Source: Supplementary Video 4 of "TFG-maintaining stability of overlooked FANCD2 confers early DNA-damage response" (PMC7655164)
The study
The authors compare two forms of the Fanconi anemia protein FANCD2 (V1 and V2) in human cells after DNA damage, and test whether the protein TFG affects how FANCD2-V2 behaves.

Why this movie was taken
It is one of four live recordings (Videos 2-5) comparing normal and deletion-mutant versions of the two proteins. From the order in the figure legend, this one shows a U2OS cell with its own TFG silenced by lentiviral shRNA, co-transfected with wild-type GFP-FANCD2-V2 (green) and wild-type RFP-TFG (red). Cells were exposed to UVB (25 J/m2 in the methods) to damage DNA, then filmed by confocal microscopy. Panels, judged from their colours: green top left, red top right, merge bottom left; bottom right is empty. The legend says one image every 30 min, the methods every 15 min for 4-6 h; no clock or scale bar is printed, and the start time of this movie is not stated.

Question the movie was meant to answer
Where in the cell are FANCD2-V2 and TFG after UVB, and how do the location and brightness of each change over time?

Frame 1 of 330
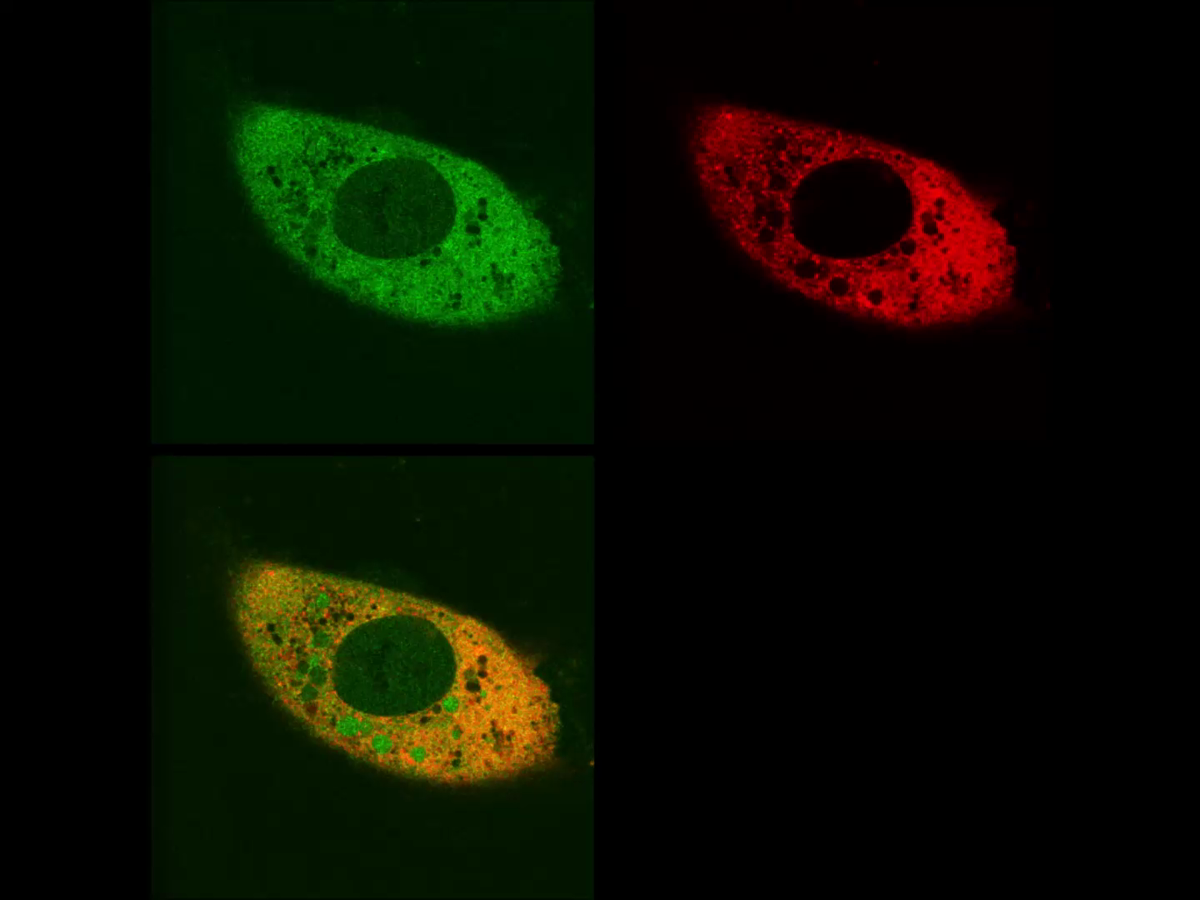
This U2OS osteosarcoma cell carries two proteins whose relationship after UVB is being tested. In other work, FANCD2 acts in the nucleus: the Fanconi core complex monoubiquitinates it with FANCI at damaged or stalled replication sites, where it helps coordinate repair. TFG is a self-assembling cytoplasmic protein, best known for organizing COPII transport at ER exit sites. With endogenous TFG silenced, RFP-TFG should be the main TFG present, so the movie can ask whether the two proteins change location or abundance together.

At this point GFP-FANCD2-V2 is mainly cytoplasmic, with a weaker, diffuse nuclear pool and no distinct repair foci. The tagged protein is too large to diffuse readily through nuclear pores, so that pool probably reflects regulated import, though out-of-focus cytoplasmic light could contribute. RFP-TFG is essentially excluded from the nucleus and is finely granular, densest in the cytoplasm at one end of the cell. The two overlap broadly there, which shows shared territory, not binding.

Many round compartments exclude both proteins, probably vacuoles or lipid droplets. Others exclude TFG yet carry FANCD2-V2 signal; their identity is unknown. Because the time since UVB is unstated, this is a starting point for comparison, not necessarily an undamaged baseline.

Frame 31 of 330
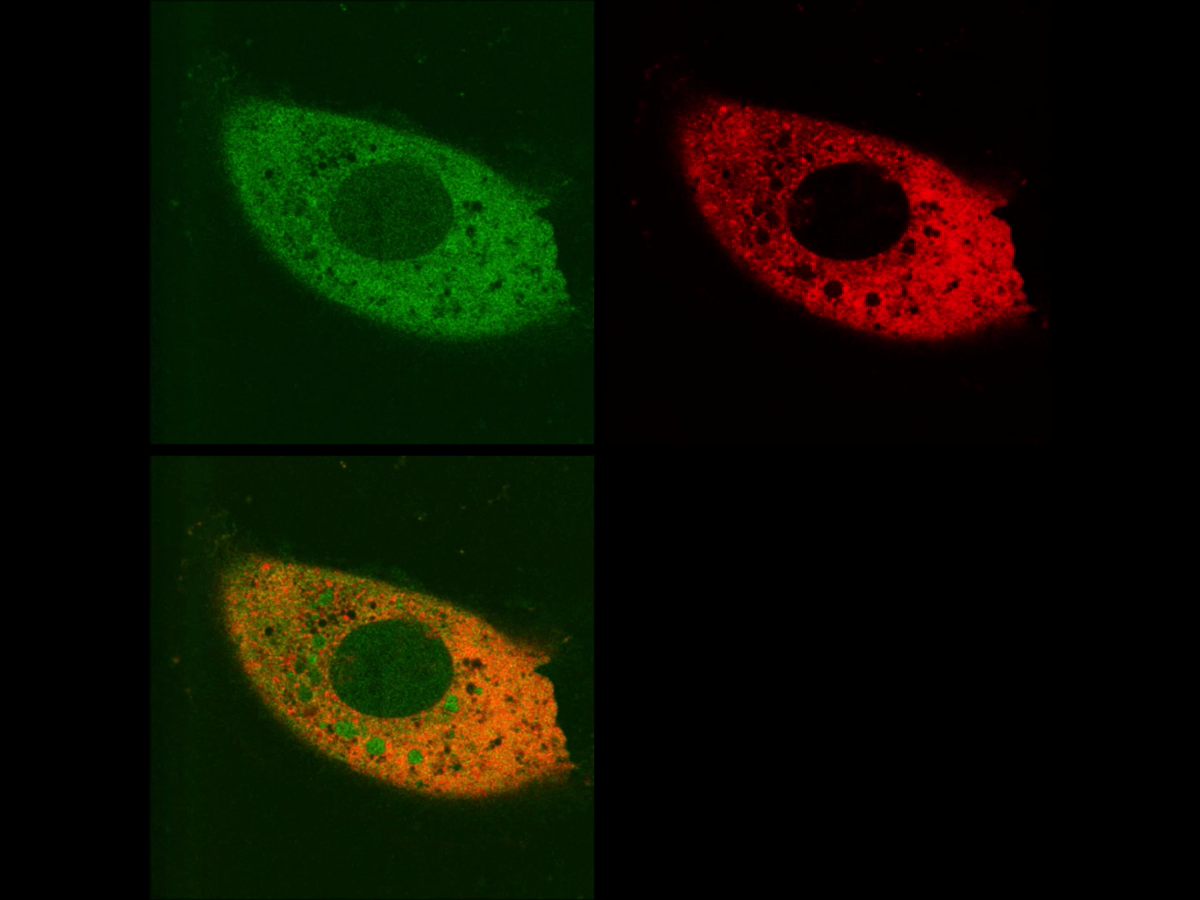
The two proteins begin to diverge: cytoplasmic GFP-FANCD2-V2 loses about a fifth of its signal, while RFP-TFG rises slightly, by about 7%, and stays densest at the same end. The opposite trends argue against focus drift or cell thinning alone, but one step cannot separate FANCD2-V2 turnover or redistribution from GFP bleaching, and continued RFP-TFG synthesis and fluorophore maturation could offset TFG loss.

The nuclear FANCD2-V2 pool hardly changes, so nucleus and cytoplasm differ less than before. That could reflect some import balancing loss, but the nucleus does not brighten and no repair foci form, so the movie does not yet show nuclear accumulation. TFG remains largely excluded; faint specks within the nuclear margin may be cytoplasm in nuclear folds or above or below the nucleus.

The cell profile widens at both ends, most at the TFG-rich end, where the edge now bows inward between protruding points, probably adhesions. The nuclear profile narrows by about 8% at the same time, so much of this widening may come from an optical section nearer the substrate, with some true spreading possible. The small compartments rearrange, and several that exclude TFG still contain FANCD2-V2, so this separation is persistent.

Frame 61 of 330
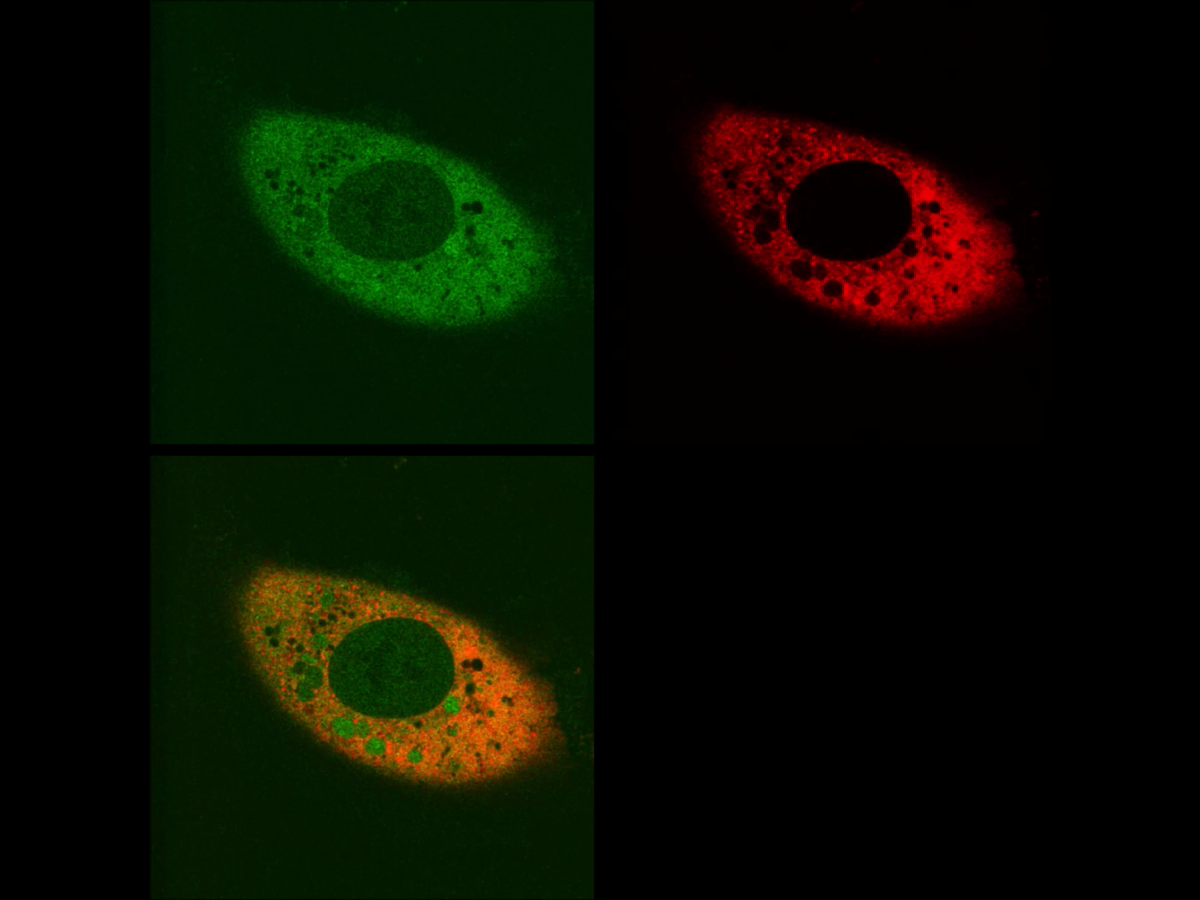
The cell keeps the same arrangement: GFP-FANCD2-V2 is mainly cytoplasmic with a weaker nuclear pool, and RFP-TFG stays outside the nucleus. Neither protein clearly relocates, and FANCD2-V2 forms no repair foci. Its cytoplasmic signal falls by about a tenth, more gently than in the previous step, and the nuclear pool and TFG fall by similar fractions. A shared drop of this kind could come from the optical section, so it is weak evidence for loss of FANCD2-V2 in particular.

Much of the apparent shrinkage probably comes from a higher optical section: the cell margins blur and material on the substrate fades, while the nuclear outline sharpens and widens by about a tenth. Some retraction or rounding is also possible. TFG specks at the nuclear margin disappear, supporting cytoplasm beneath or folded into the nucleus rather than import.

TFG-excluding compartments beside the nucleus look larger than in the preceding view, though no more numerous, and only regain the area they had at the start, so the new section explains this better than swelling. Several still contain FANCD2-V2 signal, and one touching the nucleus on the TFG-rich side is clearly brighter than the cytoplasm. Those near the nucleus keep their positions, so they are stable structures.

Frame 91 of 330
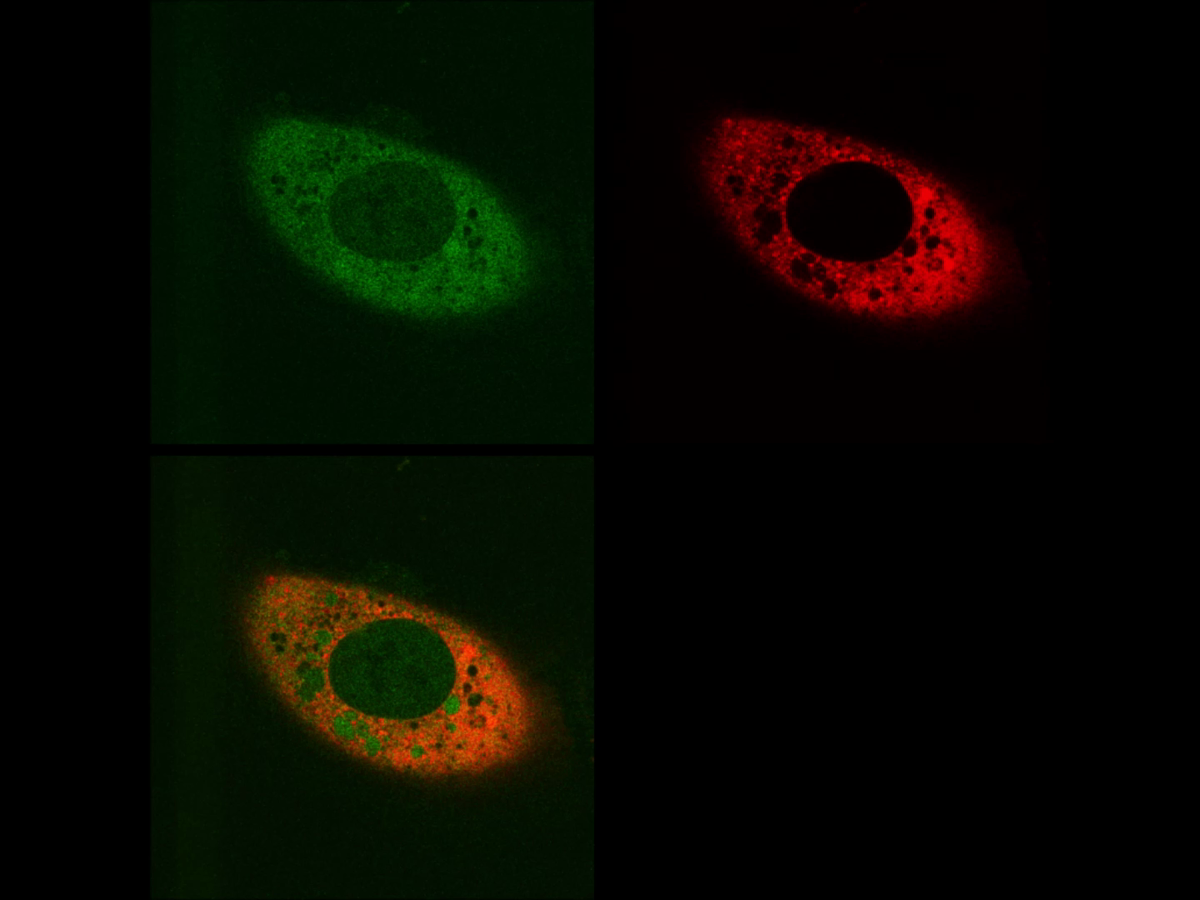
Cytoplasmic GFP-FANCD2-V2 dims by nearly another fifth, while RFP-TFG falls by less than a tenth, so the balance shifts further toward TFG. The nuclear FANCD2-V2 pool holds its level, bringing nucleus and cytoplasm closer in brightness: the nucleus is now about half as bright as the cytoplasm, against a third at the start. Without a nuclear gain or repair foci, this fits cytoplasmic loss or GFP bleaching at least as well as import. TFG stays sharply excluded from the nucleus.

The TFG-rich end draws in toward the nucleus, and the opposite end by less, while the nuclear outline barely changes. The same focal shift is therefore a weaker explanation than before, and some retraction or rounding is likely, although the blurred margin still allows a small change in section.

TFG-excluding compartments on the other side of the nucleus now form a joined, lobed area, suggesting clustering or possibly fusion; others look smaller, so swelling is not general. FANCD2-V2 differs among these compartments. In many it roughly matches or falls below the nearby cytoplasm, so they stand out in the merge because TFG is missing; but one touching the nucleus on the TFG-rich side is almost twice as bright as the typical cytoplasm, so it may hold FANCD2-V2 or be autofluorescent.

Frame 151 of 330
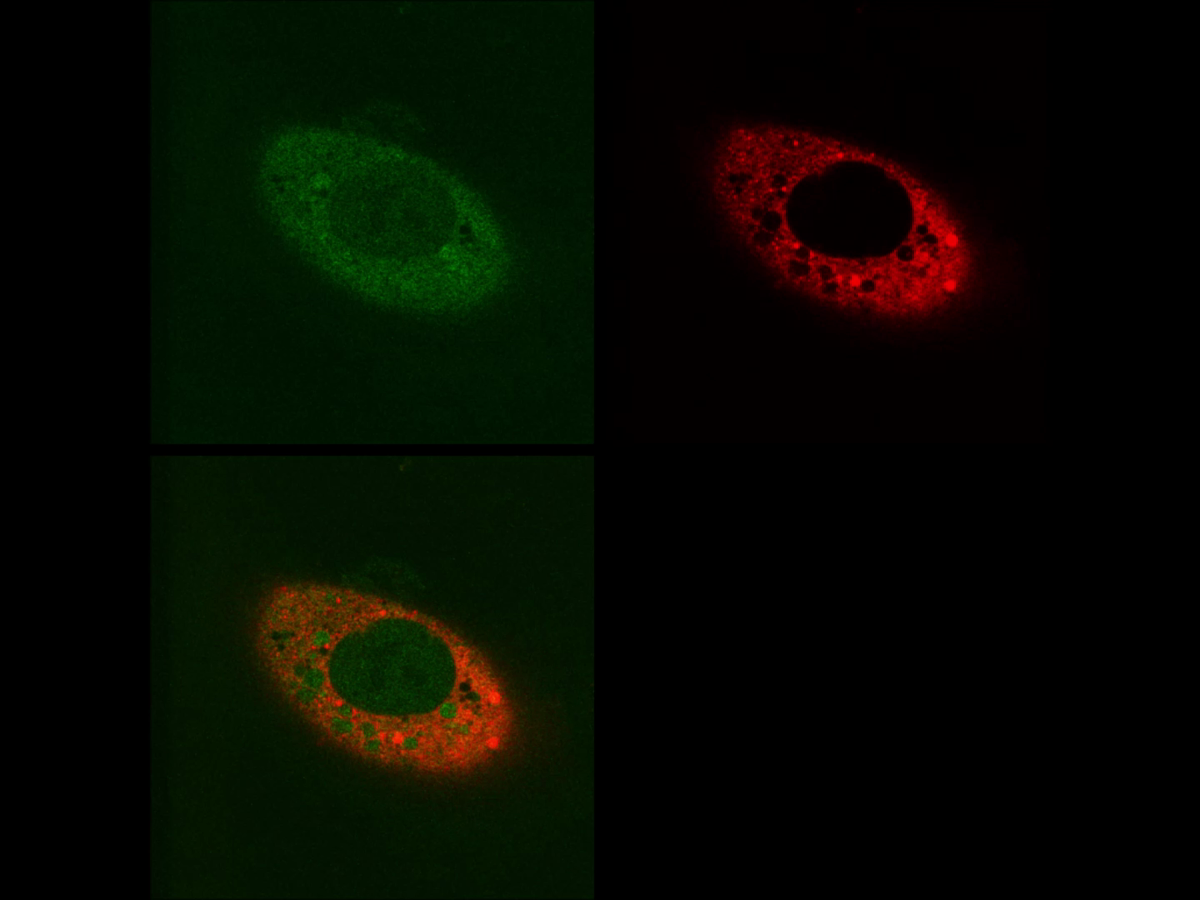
RFP-TFG starts to gather into bright, rounded cytoplasmic bodies. A few small ones appear first near the cell margin; they then become larger and more distinct, especially at the TFG-rich end. The finely granular TFG around them dims by about a tenth, continuing a decline already under way, so local concentration is accompanied by some net loss, bleaching or change of section. In other work, overexpressed TFG is first dispersed, then condenses into foci that grow and fuse within minutes [PMC12009431], so condensation is plausible here even without damage. Clustered ER exit sites, aggregates or uptake into lysosomes, where RFP stays fluorescent [PMC3931630], could look alike. Most bodies show no matching FANCD2-V2 enrichment; one at the margin may carry a weak excess, so general co-assembly is not seen.

Cytoplasmic FANCD2-V2 keeps dimming, further narrowing its difference from the nucleus, which neither brightens nor forms foci. Turnover or bleaching still fits better than import. Two TFG-excluding compartments beside the nucleus, one on each side, now stand well above the cytoplasm in FANCD2-V2 signal, at about 1.6-1.9 times its level; retention or autofluorescence could explain why they fade less.

The cell profile draws in further, by about an eighth in area, and the nucleus gains a shallow indentation, consistent with continued rounding, though a section change could contribute.

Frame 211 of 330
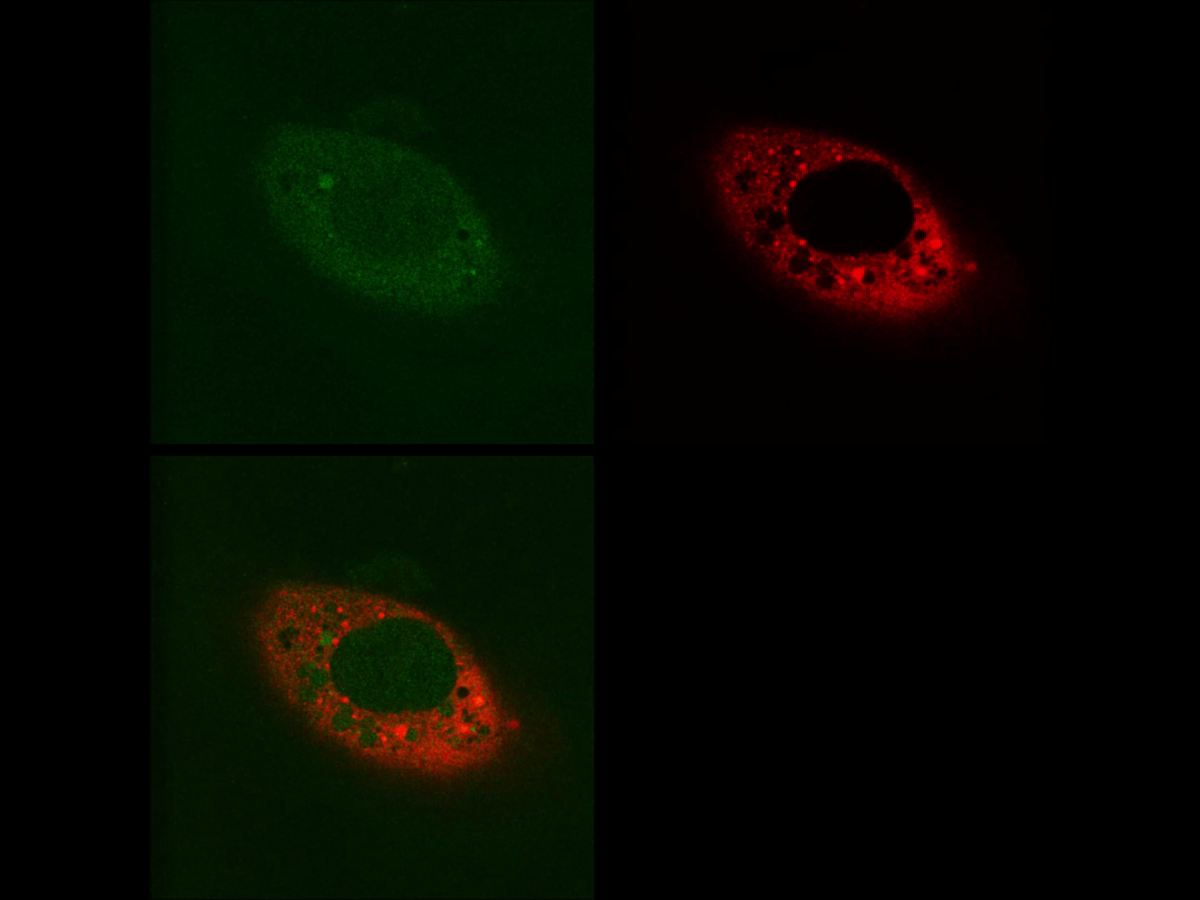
TFG keeps concentrating into cytoplasmic bodies: bodies at the TFG-rich end first grow brighter, then small ones become numerous around the other side of the nucleus, while granular TFG between them thins. The bodies also shift position, so they are probably mobile. This strengthens the case for redistribution, but condensates, ER exit site clusters and lysosomal uptake all remain possible.

Cytoplasmic FANCD2-V2 loses another third of its signal and the nuclear pool a fifth, so the nucleus now reaches about three quarters of the cytoplasmic level without brightening or forming foci. Loss or bleaching still explains this better than import. Small FANCD2-V2 specks appear at the TFG-rich end: one lies on a bright TFG body, another outside any body. Other equally bright bodies lack such signal, so this is neither general co-assembly nor simple bleed-through from RFP, but could be autofluorescence. Of the two compartments that stood out earlier, only the one on the far side of the nucleus from the TFG-rich end clearly still does. Its signal has held while the cytoplasm faded, which suggests autofluorescence, protected protein or movement into focus.

The TFG-rich end narrows, leaving a TFG body at its tip, consistent with local retraction or a small protrusion; the overall cell area barely changes.

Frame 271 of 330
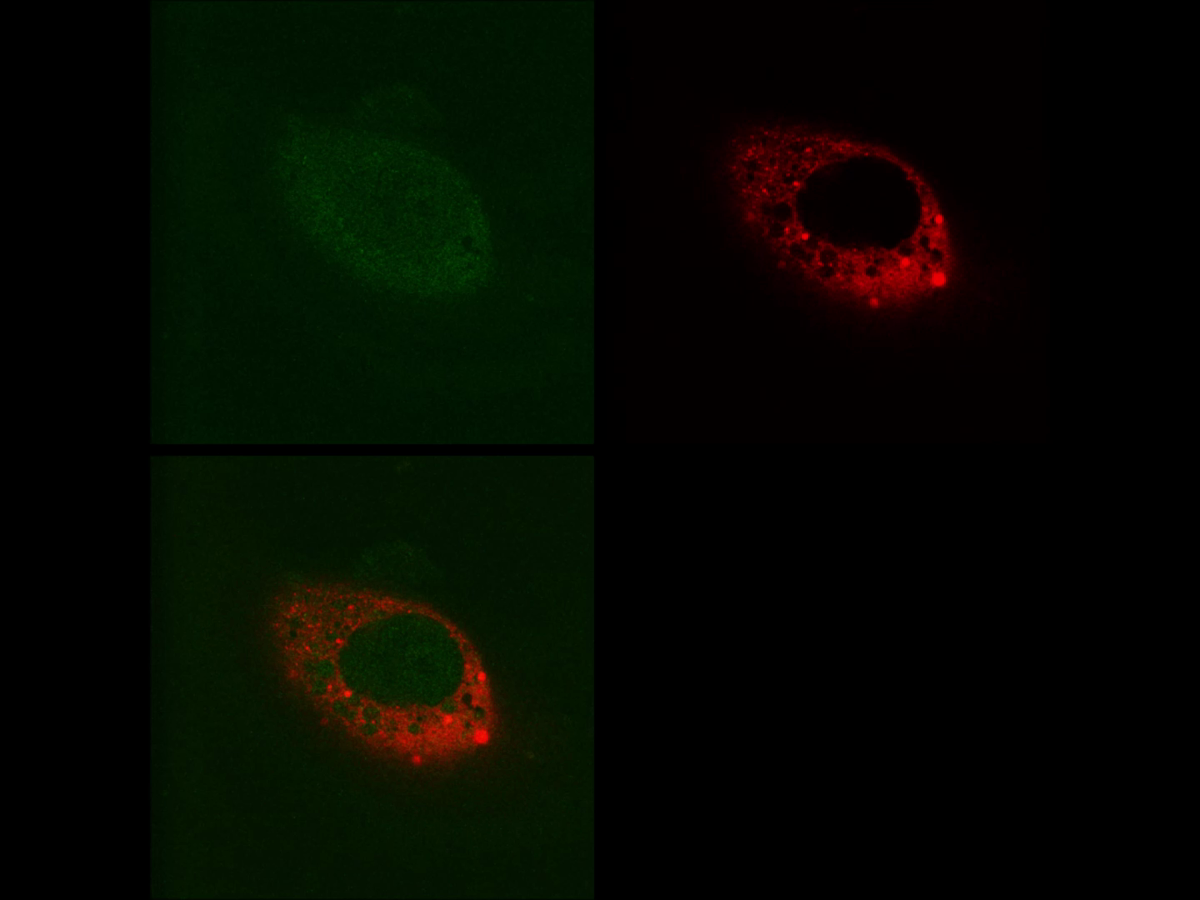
TFG now concentrates into fewer, more prominent bodies as the granular pool around them thins. Several large bodies first cluster at the TFG-rich end; by the end of the interval one large body dominates at the cell edge, with smaller ones nearby, while some of the small bodies on the other side of the nucleus are gone. Coalescence, as in condensates or lysosomes, is plausible, but no merger is seen and bodies could move out of the section. Granular TFG keeps falling, mostly on that other side, while at the TFG-rich end it holds. This uneven loss fits redistribution or a thinning far end better than RFP bleaching alone, though net TFG loss or bleaching probably contributes to the longer decline.

FANCD2-V2 fades to near-uniform faintness across cytoplasm and nucleus, still without nuclear gain or foci. Its specks first weaken and are lost by the end of the interval. The last bright compartment loses nearly half its signal early and then matches the cytoplasm, although TFG remains excluded there, so it lost or released its signal or left the section in part. Most TFG bodies show no clear matching enrichment, weakening any case for stable co-assembly.

The cell retracts further, mainly late in the interval: its TFG-rich end becomes blunt and the margin there lies closer to the nucleus, probably reflecting stress or lost adhesion.

